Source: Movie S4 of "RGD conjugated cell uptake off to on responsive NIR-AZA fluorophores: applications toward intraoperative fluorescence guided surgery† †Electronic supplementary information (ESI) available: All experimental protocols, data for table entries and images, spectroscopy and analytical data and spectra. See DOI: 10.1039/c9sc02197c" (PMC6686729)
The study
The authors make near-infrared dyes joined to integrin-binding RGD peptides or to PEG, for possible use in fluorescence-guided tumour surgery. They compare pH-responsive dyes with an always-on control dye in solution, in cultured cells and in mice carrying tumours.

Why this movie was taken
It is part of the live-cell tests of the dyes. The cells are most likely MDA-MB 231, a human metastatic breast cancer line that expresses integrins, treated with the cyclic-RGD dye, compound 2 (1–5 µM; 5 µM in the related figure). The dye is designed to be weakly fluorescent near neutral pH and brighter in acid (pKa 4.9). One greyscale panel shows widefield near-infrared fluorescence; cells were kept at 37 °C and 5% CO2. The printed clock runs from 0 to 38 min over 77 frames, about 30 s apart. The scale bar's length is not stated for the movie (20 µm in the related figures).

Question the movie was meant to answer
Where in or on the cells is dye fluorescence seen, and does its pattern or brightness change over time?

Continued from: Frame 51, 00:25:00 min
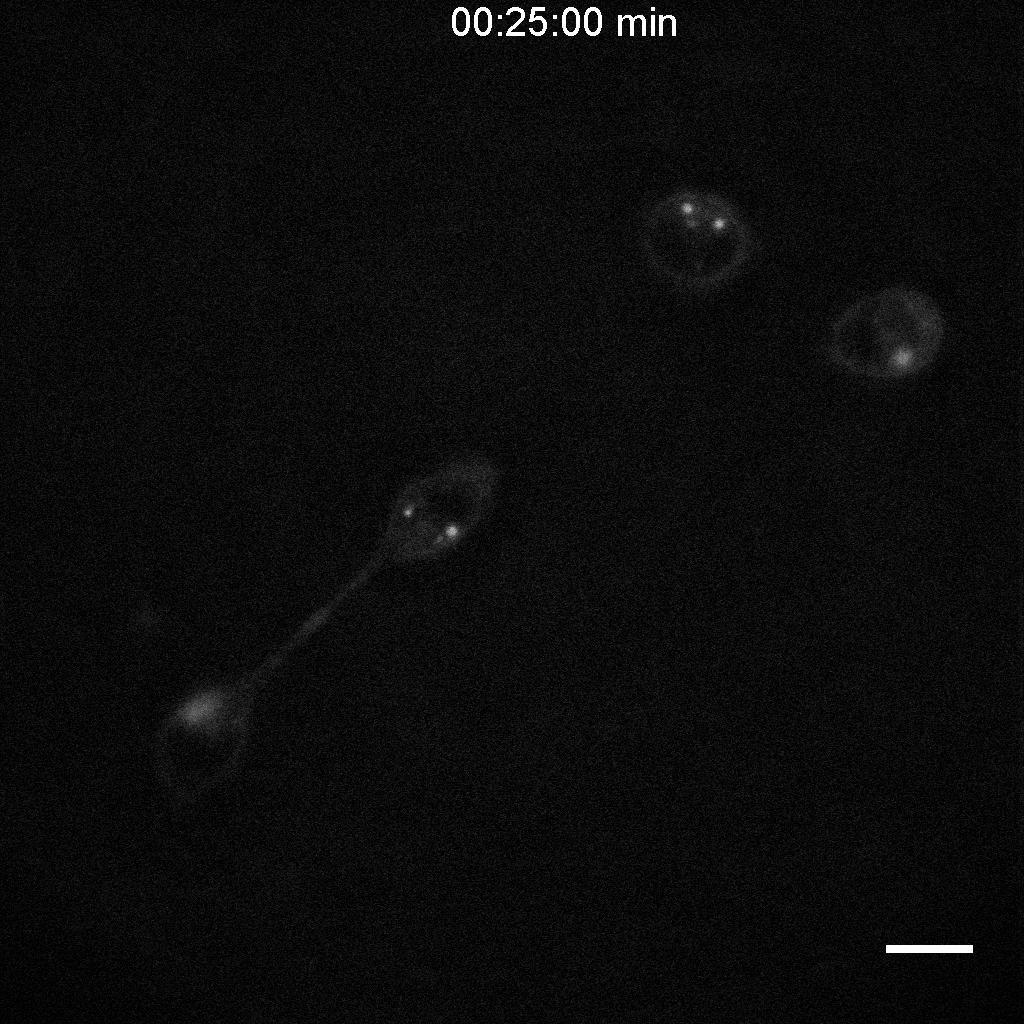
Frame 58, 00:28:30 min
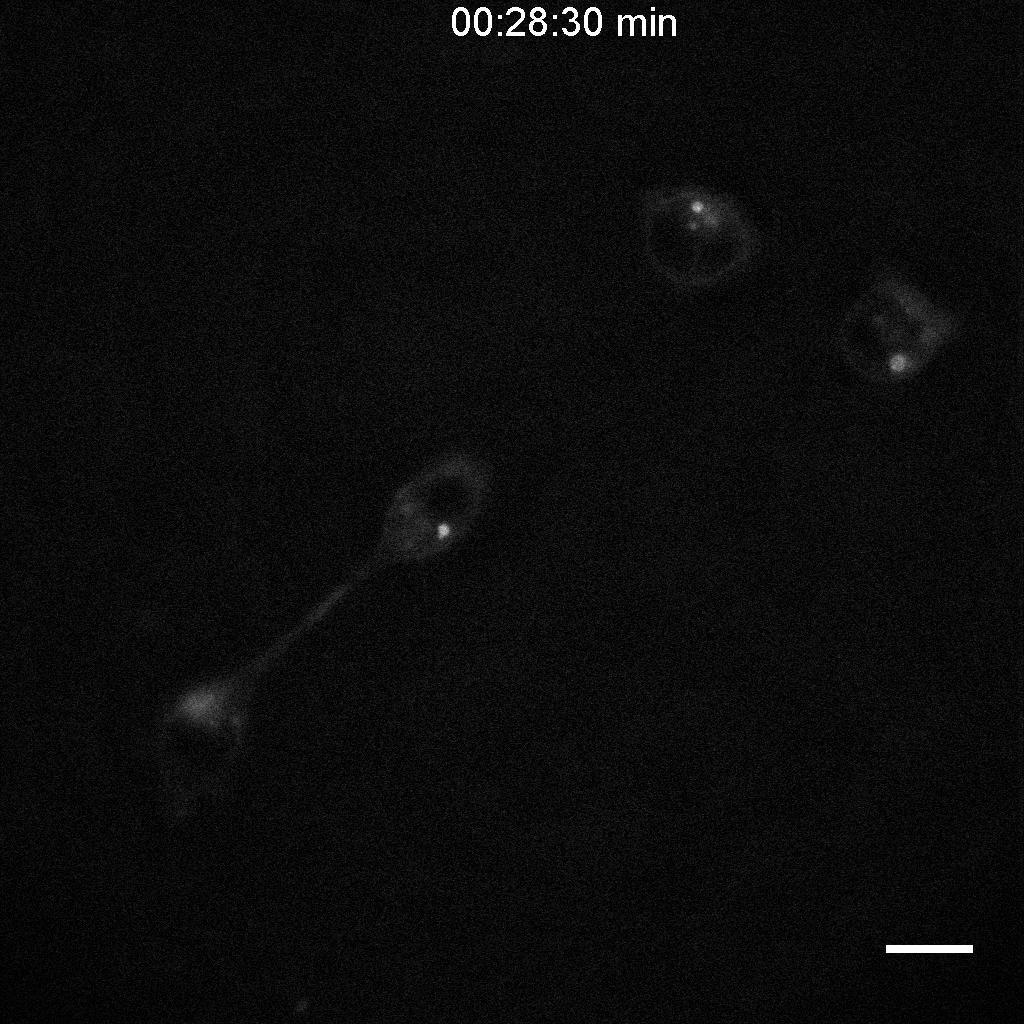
The upper cell draws its dye-filled compartments together. The distance between its two main puncta falls from about 8 to 4 µm, mostly by 27 min (scale bar taken as 20 µm), and the faint third lies beside them throughout, so it is a persistent compartment rather than flicker. Dynein commonly gathers late endosomes and lysosomes near the microtubule-organising centre, which could explain this, but cell rotation could also bring them together in projection. They stay separate, so fusion is not shown; one blurs at 28:30.

The spindle-shaped cell's dominant spot remains bright, arguing against progressive bleaching or loss of acidity. A small satellite lies beside it until about 27:30, and the punctum near the strand blurs by about 26 min. The lower cell's dye remains a broad patch.

The rightmost cell's blurred spot sharpens into an even disc again, between 3.5 and 4 µm wide, consistent with an enlarged vesicle. By 28 min, this cell loses its side taper and extends an angular corner on the opposite side, probably through local adhesion and actin remodelling. The strand persists while its thick segment becomes less distinct, so a lasting dense midbody is not shown, though focus may be hiding it.

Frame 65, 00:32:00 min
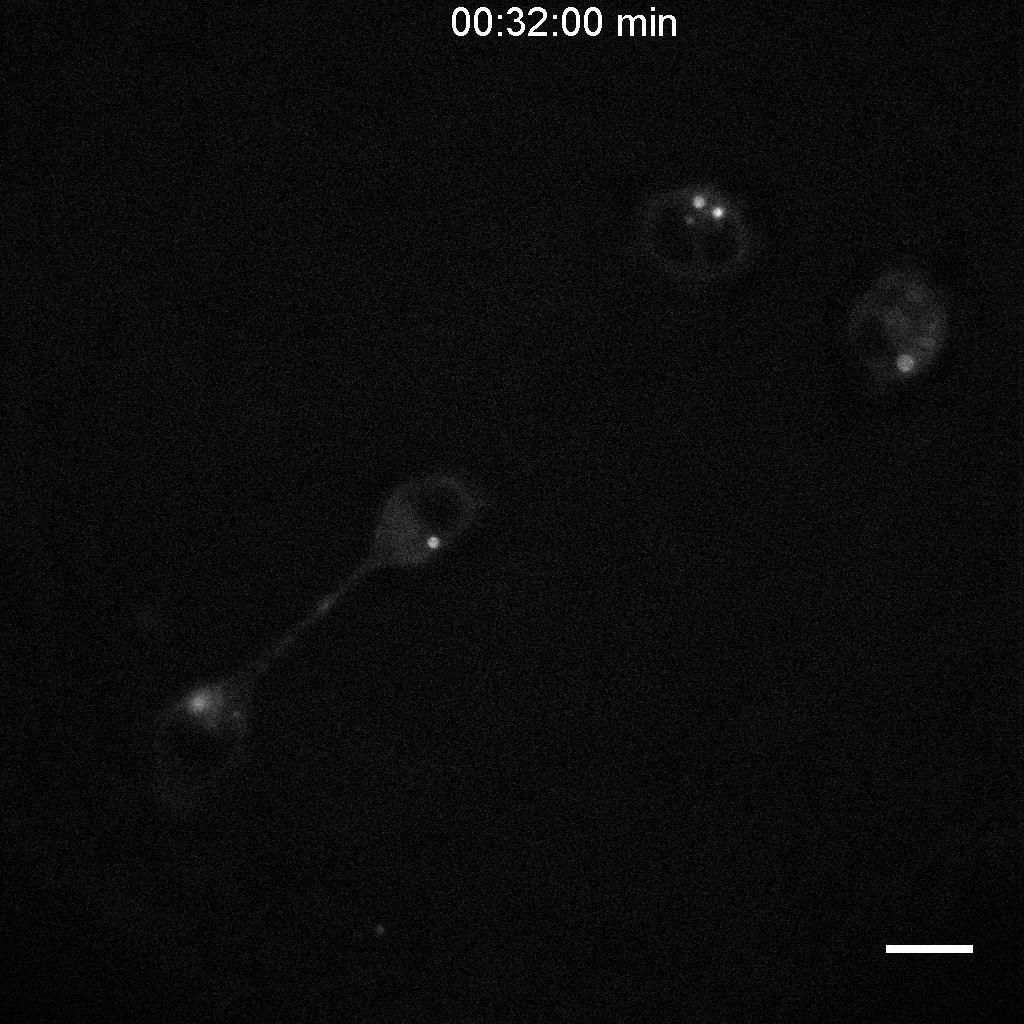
The cells keep their dye in the same compartments, and whole-cell signal changes little in this interval except for a modest rise in the upper cell. In that cell, the blurred member of the close pair sharpens by 30 min, blurs at 31 min and is sharp and bright again by 31:30. Reversal this fast fits a vesicle moving through focus better than repeated pH changes. The pair and the faint third stay clustered but separate, so fusion still isn't shown. The lower cell's broad patch condenses into a brighter core by 31 min, again suggesting refocusing, and a small separate punctum appears from about 29:30 on the edge of its dark, probably nuclear, area, either newly filled or newly in focus.

The rightmost cell withdraws its angular corner between 30 and 31 min and rounds up, so that extension was transient. Its disc persists at the cell edge, still 3.5–4 µm wide.

The spindle-shaped cell shortens and shifts toward the lower cell, carrying its spot, probably by actomyosin contraction. The strand's thick segment is distinct again from 30 min, and now lies clearly nearer the spindle-shaped cell. Its return fits a structure that had gone out of focus, and its position fits a swelling that has kept moving along a nanotube or retraction fibre.

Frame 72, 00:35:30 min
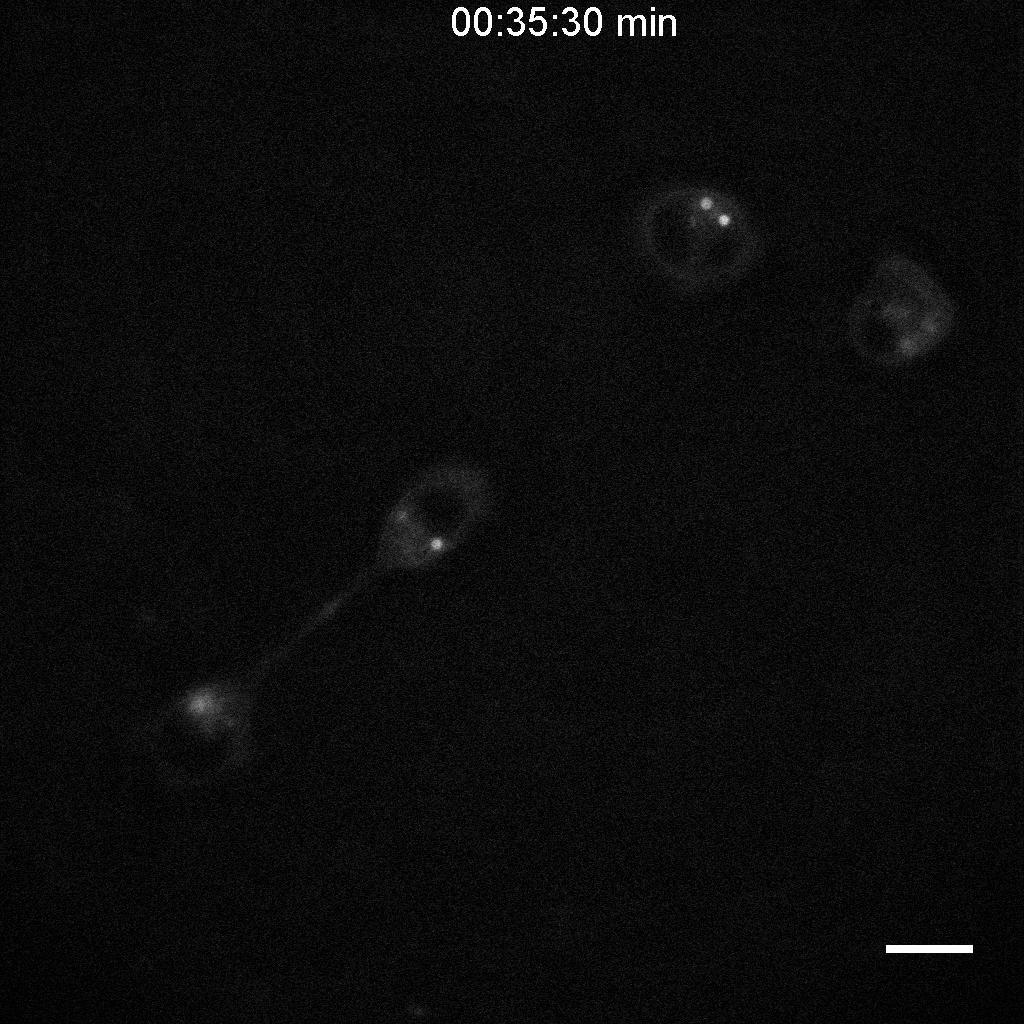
The cells keep their dye in the same long-lived compartments, and whole-cell signal creeps up by less than a tenth. In the rightmost cell, the disc blurs at 33 min, sharpens at 34 min and is dim and diffuse from 35 min. The upper cell's pair stays sharp meanwhile, so local movement in depth is likelier than a shared focus shift, though the final dimming could hide some loss of acidity or dye.

The upper cell's pair remains clustered without fusing, beside a faint band dividing its dark interior into two lobes. A lobed nucleus or two nuclei would fit, with the compartments probably gathered near the centrosome; there is no DNA or centrosome marker to check.

The spindle-shaped cell's second punctum appears at 32:30 and persists. It lies near the strand, about where one was seen around 25–28 min, so the same vesicle returning to focus is likelier than a newly filled endosome. The lower cell keeps its small punctum, withdraws its far tail and is rounder by 35 min, probably by contraction or loss of adhesion. The strand to its neighbour persists, so this rounding does not sever their connection.

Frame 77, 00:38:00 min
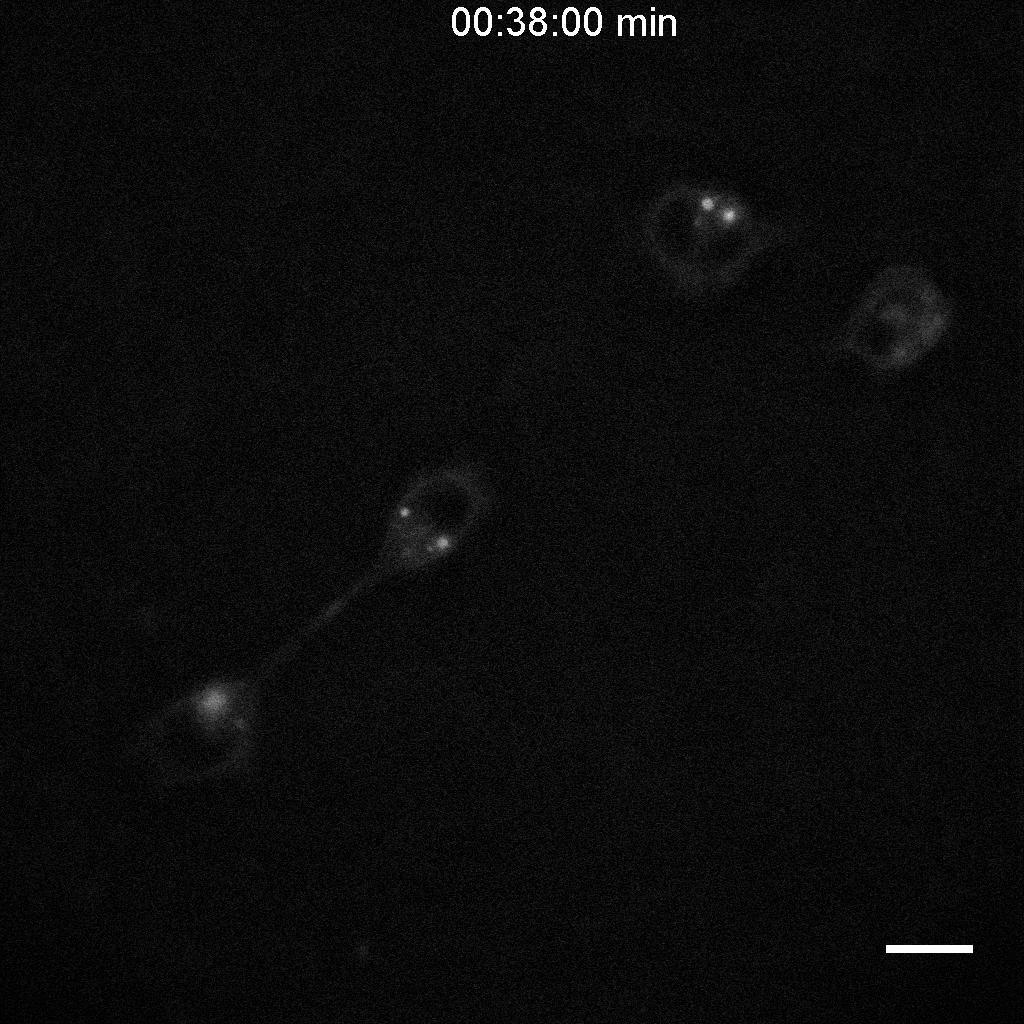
The cells end with most of their bright dye signal in the same few internal compartments. In the spindle-shaped cell, the second punctum sharpens and brightens from 36 min, while the dominant spot dims slightly and fainter puncta appear, one right beside it by 38 min. A similar satellite lay there at 25–27:30, so a neighbouring vesicle returning to focus is likelier than a fresh fragment budding from the large compartment. The lower cell's patch condenses at 36 min and spreads again by 37:30, another reversible change favouring movement in depth. The upper cell's pair stays separate. The rightmost cell's disc does not return, yet the cell's total signal falls little, less than complete loss of the disc's dye would remove. That favours a vesicle out of focus, although partial dye loss or reduced acidity remains possible.

The rightmost cell pushes out a small corner from about 37 min and the upper cell a faint taper toward it, so both can still protrude. The strand persists, its nature unresolved.

Overall, the dominant puncta brighten fastest in the first 9–14 min and then largely hold, but each cell's total fluorescence keeps rising and ends about 1.5–1.8 times its 9 min level, while rims stay faint. The later gain therefore spreads over additional, dimmer or out-of-focus compartments. This fits continued endocytic uptake, but without an integrin block, lysosome marker or always-on control here, neither receptor dependence nor acid activation is proven.

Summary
The dye's RGD peptide should dock on integrins, enter by endocytosis and fluoresce more strongly as endosomes acidify. At 0 min the cells, most likely MDA-MB 231, show only faint edges around dark interiors. Puncta, probably endosomes, appear from about 2–5 min in all four cells. By 9 min three cells concentrate signal into one or two bright compartments; the rightmost cell brightens just as early, but its compartments stay dim or out of focus until about 16.5 min.

The dominant puncta largely level off after 9–14 min, and several blur and resharpen, which fits movement in depth better than repeated pH changes. Whole-cell fluorescence nevertheless keeps rising to the end, by about 1.5–1.8 times from 9 to 38 min. From 18 min the rightmost cell shows a disc 3–5 µm wide, likely one of the large acidic vesicles named in the authors' title; it fades after 35 min, probably mainly by leaving focus. The upper cell's main pair draws together around 25–27 min and stays separate.

Meanwhile the cells retract, round up and sometimes re-extend. A strand links the lower and spindle-shaped cells throughout.

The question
Partly answered. Dye fluorescence appears faintly at cell margins at 0 min, then mostly in a few internal puncta, while the medium stays dark and the rims do not brighten. The pattern is set by 9 min, but roughly half or more of each cell's gain comes later. The authors' 2 h movie of the same dye also shows signal building throughout. Their large-acidic-vesicle movie with compound 10, apparently the always-on dye, instead shows bright cell margins together with internal vesicles, so the dark rims here agree with an off state near neutral pH, although display settings may differ.

The pattern fits endocytic uptake. It does not separate delivery from acid activation, and focus changes limit brightness comparisons in single vesicles. Integrin dependence cannot be judged here: related RGD, RAD and PEG dyes progressed similarly from membrane to vesicles in MDA-MB 231 cells (PMC11174088). Lysosomal identity needs organelle markers.

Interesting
1. The strand's thick segment travels about 15 µm toward the spindle-shaped cell between 9 and 38 min, roughly 0.5 µm per minute (scale bar taken as 20 µm). A swelling moving along a nanotube or retraction fibre fits better than a fixed midbody; because it fades in between, it may not be one structure. Confidence: moderate for the movement, low for the identity. Test: fast z-stacks with membrane, tubulin and midbody markers.

2. The disc stays wider than every other bright spot measured, which were about 2–3 µm across, even when sharpest. It may be a macropinosome or enlarged late endosome, but it widened within 30 s, so fusion or local defocus remains possible. Confidence: moderate. Test: confocal stacks with Rab5, LAMP1 and dextran, comparing bafilomycin with the always-on dye.

3. Each cell shows only a few bright compartments in this plane. The authors' z-stack of the same dye shows many puncta at different depths in most cells, so focus and early timing probably limit the count. Confidence: moderate. Test: z-stacks at each time point.

4. The upper cell loses its taper and becomes compact by 9 min. RGD might weaken integrin adhesion, but light damage, motility or focus could look similar. Confidence: low. Test: brightfield imaging with unlit, non-binding RAD-peptide and PEG-dye controls.

